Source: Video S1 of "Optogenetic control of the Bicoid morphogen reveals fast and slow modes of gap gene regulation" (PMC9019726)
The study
The authors fuse proteins, including the transcription factor Bicoid, to LEXY, a tag designed so that blue light uncovers a nuclear export signal, and follow gap gene transcription in living early Drosophila embryos when nuclear Bicoid is changed.

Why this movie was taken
It belongs to the tests of the imaging and stimulation set-up. A fluorescent LEXY-tagged protein is shown in grey in a living embryo, probably by two-photon excitation at 970 nm, with blue light (about 450 nm) delivered separately by a digital micromirror device that can project patterns. The text links the movie to NLS-EGFP-LEXY, but a related legend also mentions EGFP-Bcd-LEXY and NLS-mCherry-LEXY, so the exact protein is unsure. The grey signal shows where the tagged protein is. Single panel; the clock is in minutes (0.6 to 50.8 min); scale bar 100 µm. The timing and shape of any blue light are not stated for this movie; elsewhere in the paper it is given as a stripe across the middle of the embryo.

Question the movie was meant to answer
How is the LEXY-tagged protein distributed between nucleus and cytoplasm over time and across the embryo under these imaging and light conditions?

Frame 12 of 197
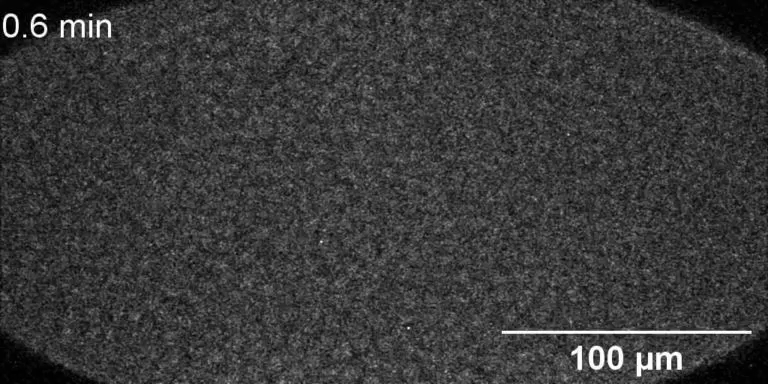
The embryo is probably a syncytial blastoderm: thousands of nuclei share one cytoplasm just beneath the surface and divide almost in step, with no membranes yet between them. The opening card says it carries "uniform" eGFP-Bcd-LEXY, presumably Bicoid spread evenly along the body axis instead of as a gradient, imaged at 970 nm without blue light. In the dark, Bicoid's own import should favour accumulation inside nuclei. Blue light unfolds LEXY's light-sensing helix and exposes an export signal; in cultured cells a LEXY cargo then leaves with a half-time under a minute and returns within about 15 min of darkness (PMC4748110). This embryo is therefore the imaging control: if 970 nm light alone triggered export, nuclei should fail to hold the protein.

At this moment the protein is not clearly concentrated in nuclei. Its signal is weak and nearly even across the cortex, with at most a very faint, coarse mottling and no obvious difference along the long axis. Three states would give this: mitosis, when nuclear envelopes become leaky and nuclear proteins spill into the cytoplasm; export triggered by the imaging light itself; or protein too scarce to rise above the detector noise. One frame cannot separate them. Nuclei refilling together would favour mitotic exit, and their spacing would help tell the cycle.

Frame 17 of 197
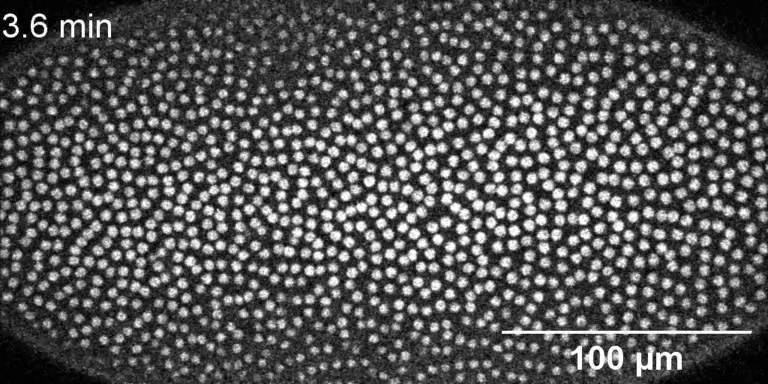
The nuclei are reassembling after a mitosis and importing eGFP-Bcd-LEXY, which favours mitotic exit among the three earlier options and rules out protein too scarce to detect. Small, faint nuclei first appear at 1.8 min in a patch between mid-embryo and one end, span most of the embryo's length by 2.4 min, and by 3.6 min are swollen and bright over most of the surface, while the cytoplasm between them dims. Growth and filling together suggest that resealed envelopes with working pores are importing cargo as chromatin decondenses. Recovery from light-driven export should instead refill nuclei already at full size.

The staggered start probably reflects a mitotic wave through the shared cytoplasm, and the flank nuclei still small and faint at 3.6 min may be the last to exit, although they may also be entering focus on the curved surface. Nuclei lie about 6.5 µm apart, which fits early cycle 14 better than the sparser cycle 13; a long interphase without another division would support this. No part of the embryo stays unfilled, as expected without blue light and if 970 nm excitation does not drive LEXY export.

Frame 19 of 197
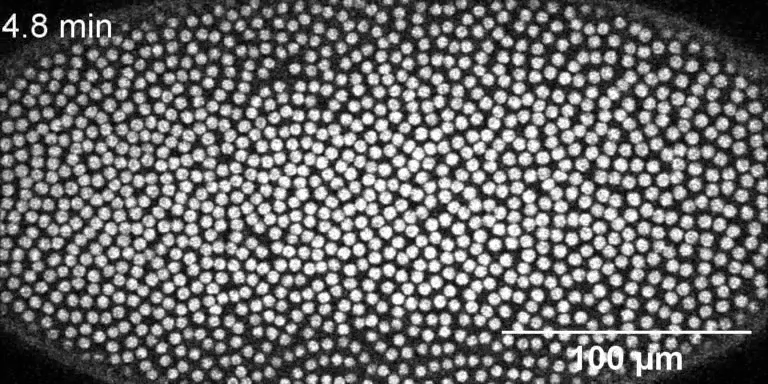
The newly formed nuclei keep swelling as they import eGFP-Bcd-LEXY, so early interphase continues. Over 1.2 min a typical nucleus near mid-embryo widens from about 3.9 to 4.5 µm, gaining roughly half again in volume if it stays spherical. It also becomes brighter, so its protein content must rise. The cytoplasm between nuclei stays dark, consistent with import having drained a shared pool. Probably chromatin is decondensing while imported protein and water expand the nucleus.

The flank nuclei, faint at 3.6 min, are now catching up, as expected if they left mitosis later, though their rise into focus could contribute. The nuclei neither divide nor rearrange much. No band along the embryo stays unfilled, so the 970 nm imaging light causes no export strong enough to prevent accumulation.

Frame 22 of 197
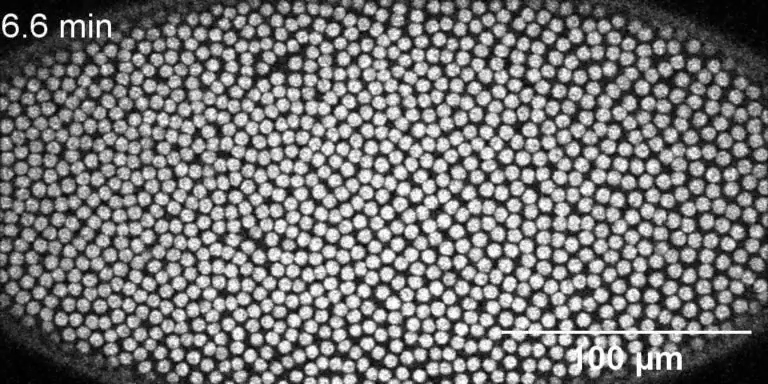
The nuclei keep growing, but eGFP-Bcd-LEXY no longer becomes more concentrated inside them. Near mid-embryo they widen from about 4.5 to 4.9 µm, adding perhaps a third to their volume, while their signal levels off or dips slightly; the brightest nuclei are near the display's ceiling, so a small further rise could be hidden. Import therefore probably still adds protein, but only about fast enough to offset dilution by swelling, as expected once the cytoplasmic pool is low. The cytoplasm stays dark, so a small dip looks more like dilution than export.

The lower-flank nuclei, small and faint at 4.8 min, nearly match their neighbours by 6.6 min, so their lag was temporary. Nuclear interiors now look mottled, perhaps because compact chromatin or forming nucleoli exclude the protein, though detector noise contributes.

Nuclei are brightest around mid-embryo and somewhat dimmer toward both ends, probably through curvature or uneven excitation. A normal Bicoid gradient should be highest anteriorly; the lack of a one-ended gradient fits the "uniform" supply of this fusion.

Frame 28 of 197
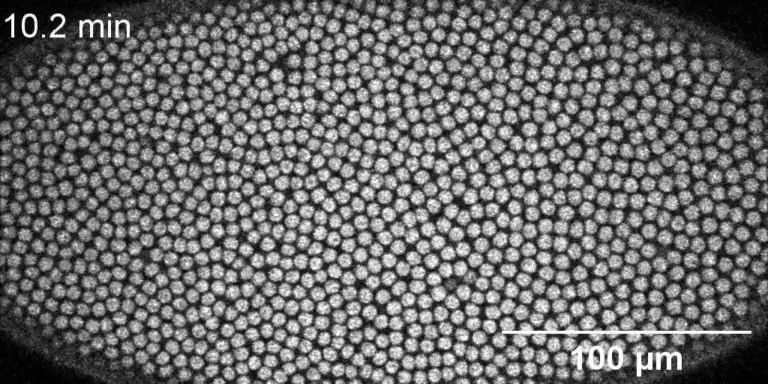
Import and nuclear swelling are now close to balance as interphase continues. Nuclei stop widening at about 5 µm and dim gradually together across the embryo, by roughly a tenth. The cytoplasm between them stays dark, so dilution during the last growth could explain some of the dimming, with bleaching a possible contributor. Because no blue light is given and the loss is modest and everywhere alike, LEXY-driven export is not needed to explain it.

The nuclei also settle into a more even array, and gaps left after mitosis narrow. Forces carried by microtubules and cortical actin probably space them, though whether these act mainly as repulsion or attraction is debated (PMC8641897).

One mid-embryo nucleus behaves differently: already dimmer at 6.6 min, it fades steadily while its neighbours stay bright, and an adjacent nucleus later dims too. They may be sister nuclei damaged in the last division and dropping toward the yolk, a known culling response, though a local import failure or leaky envelope would look similar. Ten minutes without division remains compatible with either cycle 13 or 14.

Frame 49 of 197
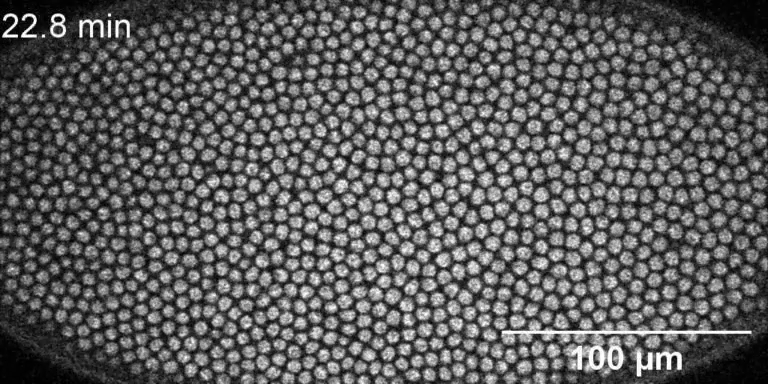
The embryo stays in one long interphase, and its nuclei hold eGFP-Bcd-LEXY without dividing. About 21 minutes have passed since they reformed, and they remain round, intact and far brighter than the cytoplasm. In wild-type embryos near 25 °C, cycle 13 would usually be ending by now, so with the tight spacing this strengthens the case for cycle 14, when the embryo pauses to cellularise. The protein does not mark membranes, so furrows cannot be checked.

Nuclear growth has stopped, and cross-sections now narrow slightly, from about 5.0 to 4.6 µm, so continued swelling no longer explains the dimming. Signal drops by less than a tenth by about 15 min and then holds nearly steady. Early apical-basal elongation could narrow the nuclei; bleaching could dim them. No region or moment shows an abrupt loss, so repeated 970 nm scans do not visibly drive LEXY export.

The two fading mid-embryo nuclei are both faint or nearly gone at 12.0 min and absent by 14.4 min, and neighbours then close most of the gap. That favours their sinking from the cortex over an import failure, which would probably leave a space occupied by a dark nucleus. In other embryos, cortical nuclei are likewise lost singly or as adjacent pairs (PMC13197460).

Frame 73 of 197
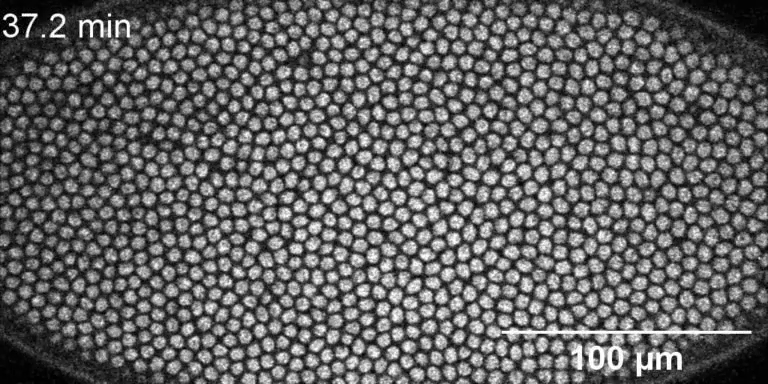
The embryo remains in the same interphase about 35 minutes after its nuclei reformed, far beyond a normal cycle 13, so cycle 14 is now the strong reading. Cellularisation is probably under way, although this protein cannot show the furrows. The nuclei keep their number and spacing, but by about 32-37 min more of their outlines are slightly oval or angular instead of round. In cycle 14, microtubules and a growing lamina are known to elongate and reshape nuclei, which could explain this, though tilt within the section is possible.

Until about 34 min the nuclei hold an almost constant concentration of eGFP-Bcd-LEXY while their cross-sections narrow a little further, from about 4.6 to 4.4 µm. Between 34.2 and 34.8 min nuclei and cytoplasm over the whole embryo brighten together by nearly a tenth and the nuclear profiles widen at once. So sudden a step in both compartments is more likely a shift of the optical section than synthesis, import or relief of export. The cytoplasm stays dark throughout and no region loses its nuclear protein, so after more than half an hour the imaging light still drives no visible export.

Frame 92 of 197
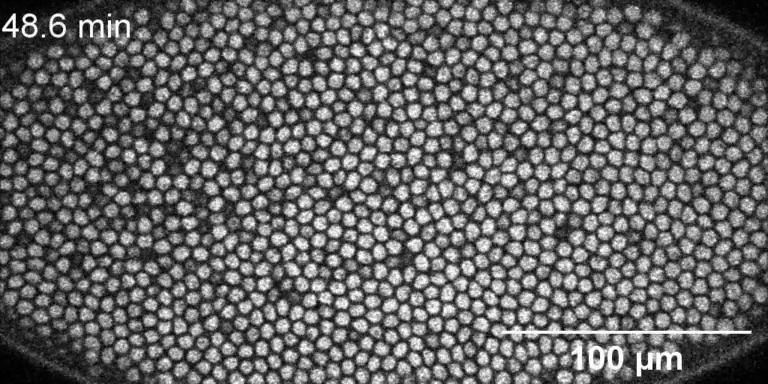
The nuclei are losing their shared level beneath the surface, probably as the cycle 14 layer matures. Until about 41 min they form a nearly even sheet; from 43 min, and clearly by 45-49 min, scattered nuclei in the third of the embryo left of centre shrink to small, faint profiles or vanish, while immediate neighbours stay large and bright. By 48.6 min some do so near mid-embryo and beyond, but the right end stays largely ordered. Graded fading with shrinking outlines suggests the optical section now cuts through nuclear tips. A sudden shift of the section at 47.4 min supports this: the whole field brightens and several faint nuclei regain larger, brighter profiles, so they had moved in depth and were not lost. In other embryos nuclei share a common depth until germ-band extension begins and then disperse apically and basally to relieve crowding (PMC11450824); an early form of that staggering is a plausible cause, though one plane cannot exclude some true loss.

This mosaic does not look like LEXY export, which no blue light is here to trigger and which should brighten the cytoplasm around emptied nuclei. Nuclei still in the section keep their eGFP-Bcd-LEXY, and none divide some 46 minutes after reforming.

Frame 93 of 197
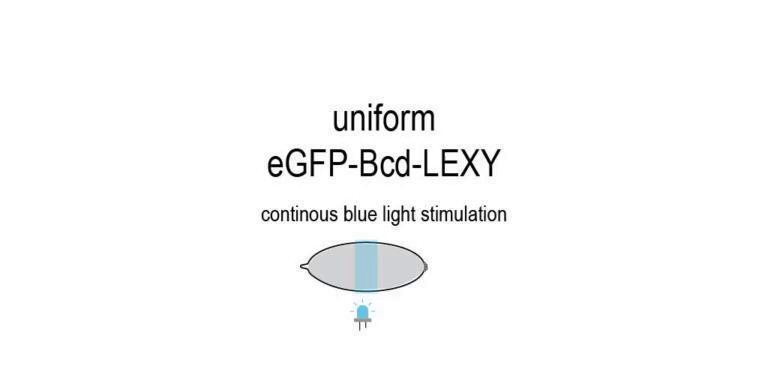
The first embryo's recording ends here, and a title card introduces a new condition, so no nuclear change can be read over this interval. The next embryo carries the same eGFP-Bcd-LEXY made "uniform", presumably meaning even along the body axis instead of as an anterior gradient, but now with continuous blue light on a central stripe.

The first embryo, imaged at 970 nm without blue light, becomes the comparison: its filled nuclei and absent stripe show how this fusion behaves when imaging is the only light.

Uniform supply makes the test cleaner, because nuclei outside the stripe serve as internal controls. If LEXY works, nuclei inside should stay depleted for as long as light holds export above import, with brighter cytoplasm between them. Scattered light and protein exchange through the cytoplasm would probably soften the stripe's edges.

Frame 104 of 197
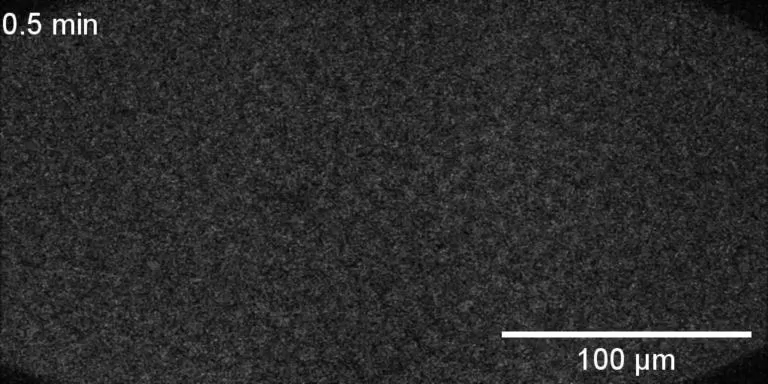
In this second embryo, the eGFP-Bcd-LEXY fusion is spread through the cortex with no strong nuclear store, probably because the nuclei are in or just leaving mitosis. At 0.5 min the signal is weak and nearly even, with no array of clearly filled or emptied nuclei, much as the first embryo looked before its nuclei reformed. A very faint mottling, repeating every 8-10 µm, runs through mid-embryo and toward the right end. It is coarser than the roughly 6.5 µm spacing of the first embryo's new nuclei, so it probably marks the last trace of protein in the sparser mitotic figures of the previous cycle. The stripe of light alone cannot easily explain the even signal, since nuclei outside it should still hold Bicoid; widespread export from stray light remains possible. No bright chromosome-like patches stand out either, so little of the fusion appears concentrated on condensed chromatin, though noise could hide a small bound fraction.

The absence of a central stripe does not yet count against LEXY: with nuclear envelopes open, export has no compartment to empty. The lack of an obvious one-ended gradient fits the "uniform" label. The real test comes as envelopes reseal: unlit nuclei should fill, while lit ones should stay depleted.

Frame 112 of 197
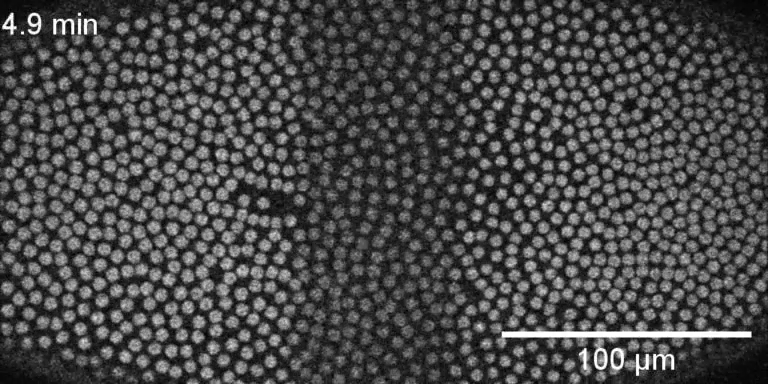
The second embryo leaves mitosis, and its nuclei import eGFP-Bcd-LEXY except where light appears to hold it back. This supports open envelopes, rather than stray-light export, as the reason for the earlier even signal. Nuclei appear first in one end region at 1.6 min and faintly at the other by 2.2 min, and filling converges on the middle, as expected of mitotic waves through shared cytoplasm. Near the first end they widen from roughly 3.2 to 4.8 µm by 4.9 min, at least a threefold volume gain if spherical, and stay bright while the cytoplasm darkens.

Mid-embryo nuclei become visible only at about 3-4 min. By 4.9 min they form a dim band roughly 65 µm wide, with slightly brighter cytoplasm between them. Late mitotic exit could contribute, but a wave should grade smoothly; the band's fairly straight, abrupt edges favour LEXY-driven export. These nuclei are still nearly three times brighter than their cytoplasm, so export only partly offsets import. If light is responsible, the band should persist after they finish growing.

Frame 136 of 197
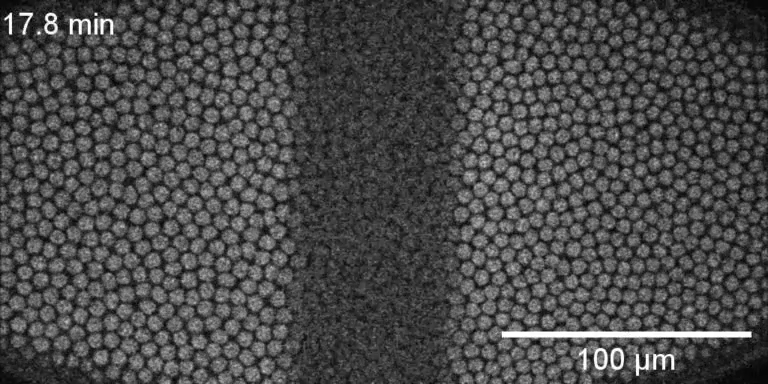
Blue light now appears to hold eGFP-Bcd-LEXY export high enough to cancel most of its nuclear enrichment inside the stripe. Nuclei there fade steadily from about 5 min: their excess over the cytoplasm halves by about 8 min, they remain as faint discs at 10-11 min, and they then almost merge with cytoplasm brighter than that outside. This loss, while neighbours stay filled, argues against late mitotic exit as the band's main cause. The protein is redistributed rather than destroyed: as the nuclei dim, the spaces between them brighten. A small nuclear excess probably remains, and nuclei are not darker than cytoplasm. In cultured cells LEXY cargo leaves with a half-time under a minute, but more slowly when it binds DNA (PMC4748110), so DNA binding by Bicoid, or early import slowing until export can match it, could explain the several-minute decline.

The border stays within about a nuclear row, so activated protein probably reverts or is re-imported soon after leaving the light. Nuclei flanking the stripe look somewhat brighter than those farther away, but the unlit first embryo also brightens toward mid-embryo, so curvature and illumination could account for most of this.

Unlit nuclei near the stripe widen from about 4.5 to 5 µm, mostly by 7 min, and dim modestly, consistent with dilution. They pack evenly, closing a gap beside the stripe, and none divide.

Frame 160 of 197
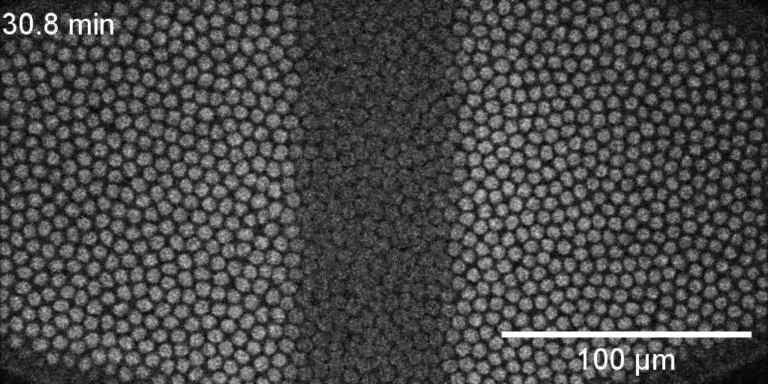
Continuous light still prevents eGFP-Bcd-LEXY from accumulating in stripe nuclei, so export has opposed import for over 20 minutes without clear adaptation. The border holds to about one nuclear row, where intermediate nuclei probably receive scattered light or exchange protein with unlit cytoplasm.

The balance is not perfectly static in appearance. By about 26 min, and more clearly at 30.8 min, faint nuclear discs and darker gaps reappear inside the stripe. The same sharpening happens among unlit nuclei, whose gaps darken over the same minutes, so it probably comes from a change shared by the whole layer, such as narrowing nuclei or membrane furrows and organelles excluding the protein from the spaces between them, more than from import gaining on export. The stripe does not brighten overall, which makes substantial refilling unlikely.

Unlit nuclei remain filled but narrow gradually from roughly 5 to 4.6-4.7 µm near the stripe, widening the dark spaces between them. This fits early apical-basal elongation, although a shift in the optical section is possible. No nuclei divide some 28 minutes after reforming, so this embryo too is probably in cycle 14 and cellularising.

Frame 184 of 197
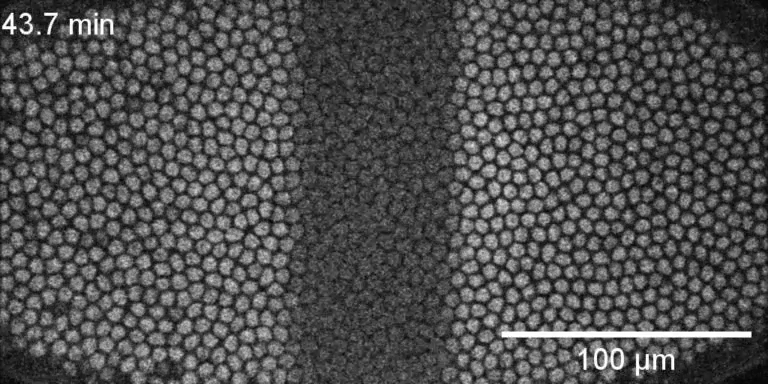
Continuous light still keeps eGFP-Bcd-LEXY from accumulating in stripe nuclei, now about 40 minutes after they reformed. The stripe stays about 65 µm wide, and its border holds to roughly one nuclear row, so export shows no fatigue and unlit nuclei have not lost their store despite this long neighbouring loss. Bicoid would have little opportunity to activate targets such as hunchback inside the stripe. Transcription is not shown here, but in the study's Video S2 hunchback reporter spots look sparse inside a similar lit stripe.

The faint discs and dark gaps in the stripe sharpen slightly until about 36 min and then soften again. With no lasting gain, import is not steadily overtaking export, which favours a steady balance in which furrows or organelles exclude protein from the gaps.

Unlit nuclei stop narrowing, at about 4.6-4.8 µm near the stripe, and more become oval or angular, probably as they reshape in crowded, cellularising cortex. From about 39 min a few far from the stripe, toward the left end, fade beside bright neighbours. As in the first embryo, staggered depth is likelier than export, though loss from the cortex remains possible.

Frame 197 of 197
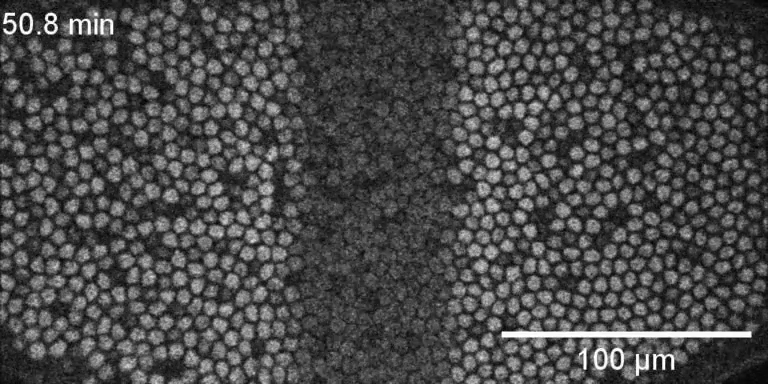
The unlit nuclei are losing their shared depth, just as in the first embryo and at a similar age, some 43-48 minutes after reforming. From about 46 min, more sharply after 47.5 min, scattered nuclei on both sides of the stripe shrink to small, faint profiles and then vanish, while adjacent ones stay large and bright. The vacated spaces fall darker than the stripe's cytoplasm instead of filling with exported protein, so displacement from the optical section is likelier than spreading export. Matching timing, and its occurrence in the first embryo without any blue light, favour a developmental process over random culling or blue-light damage. In other embryos nuclei leave a common depth as germ-band extension begins (PMC11450824), so this may mark the approach of gastrulation; no tissue marker here can confirm the stage.

Stripe nuclei still hold no strong eGFP-Bcd-LEXY store, and the border stays near one nuclear row, so export works to the end. Dark patches also open inside the stripe from about 49.7 min, perhaps because its nuclei and cytoplasm are shifting too. Because the light never goes off here, the movie cannot show recovery.

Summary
Both embryos carry uniform eGFP-Bcd-LEXY, which enters nuclei by import; blue light exposes an export signal that opposes this. Both begin with a nearly even signal, probably in mitosis, then their reforming nuclei fill.

In the first, imaged at 970 nm without blue light, nuclei appear at 1.8 min and most are filled by 3.6 min. They swell until about 8-9 min, then narrow slightly, and keep the protein to 48.6 min without dividing, which points to cycle 14.

The second receives a continuous central stripe of blue light. Its nuclei fill from both ends from 1.6 min. Stripe nuclei fill weakly, stand out as a dim band by 4.9 min, lose half their excess by about 8 min, and fade to near cytoplasmic level by about 13-22 min, while the cytoplasm between them becomes brighter than outside. The stripe, about 65 µm wide, persists to 50.8 min with a border of roughly one nuclear row.

Late in both, scattered nuclei leave the imaged plane, probably by moving to different depths.

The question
The movie answers the question clearly. Imaging at 970 nm alone leaves the protein in the nuclei: the first embryo (frames 17-92) shows sustained storage and no stripe. A whole-field brightness step near 34.8 min is probably a focus shift, not recovery from export.

Under continuous striped light, unlit nuclei concentrate the protein above dark cytoplasm along the visible axis, while lit nuclei stay only slightly above cytoplasmic level from about 13 min to the end (frames 112-197, especially 136). Unlit nuclei in the same embryo serve as internal controls, so failed import everywhere or protein loss cannot explain the stripe.

The answer is only partial for kinetics: light was on throughout, so export and recovery times after switching, and reversibility, remain unseen. Other imaging wavelengths and transcription are not shown.

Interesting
1. Stripe nuclei fill weakly before losing contrast over many minutes, slower than the sub-minute export of LEXY cargo in cultured cells (PMC4748110). Import after mitosis may briefly outpace export, Bicoid may be held by DNA, or exportin or light may be limiting. I am fairly sure of the delay, not its cause. Switching light on in mid-interphase, varying its intensity, or using a fusion that cannot bind DNA would separate these.

2. Unlit nuclei beside the stripe look brighter than distant ones, which could mean they capture exported protein. The unlit embryo brightens toward mid-embryo in a similar way, so curvature and illumination may explain most of it, and my confidence in capture is low. Moving the stripe, or normalising to a nuclear marker without LEXY, would test it.

3. Nuclei shrink and vanish individually at about 43-51 min in both embryos, and some regain brightness when the section shifts at 47.4 min in the first. This favours staggering in depth over export or loss; nuclei elsewhere disperse in depth as germ-band extension begins (PMC11450824). Its presence without blue light argues against blue-light damage. I am fairly confident it occurs, less so of the cause. Z-stacks with histone and membrane markers would settle it, and an unimaged control would test damage from the imaging laser.

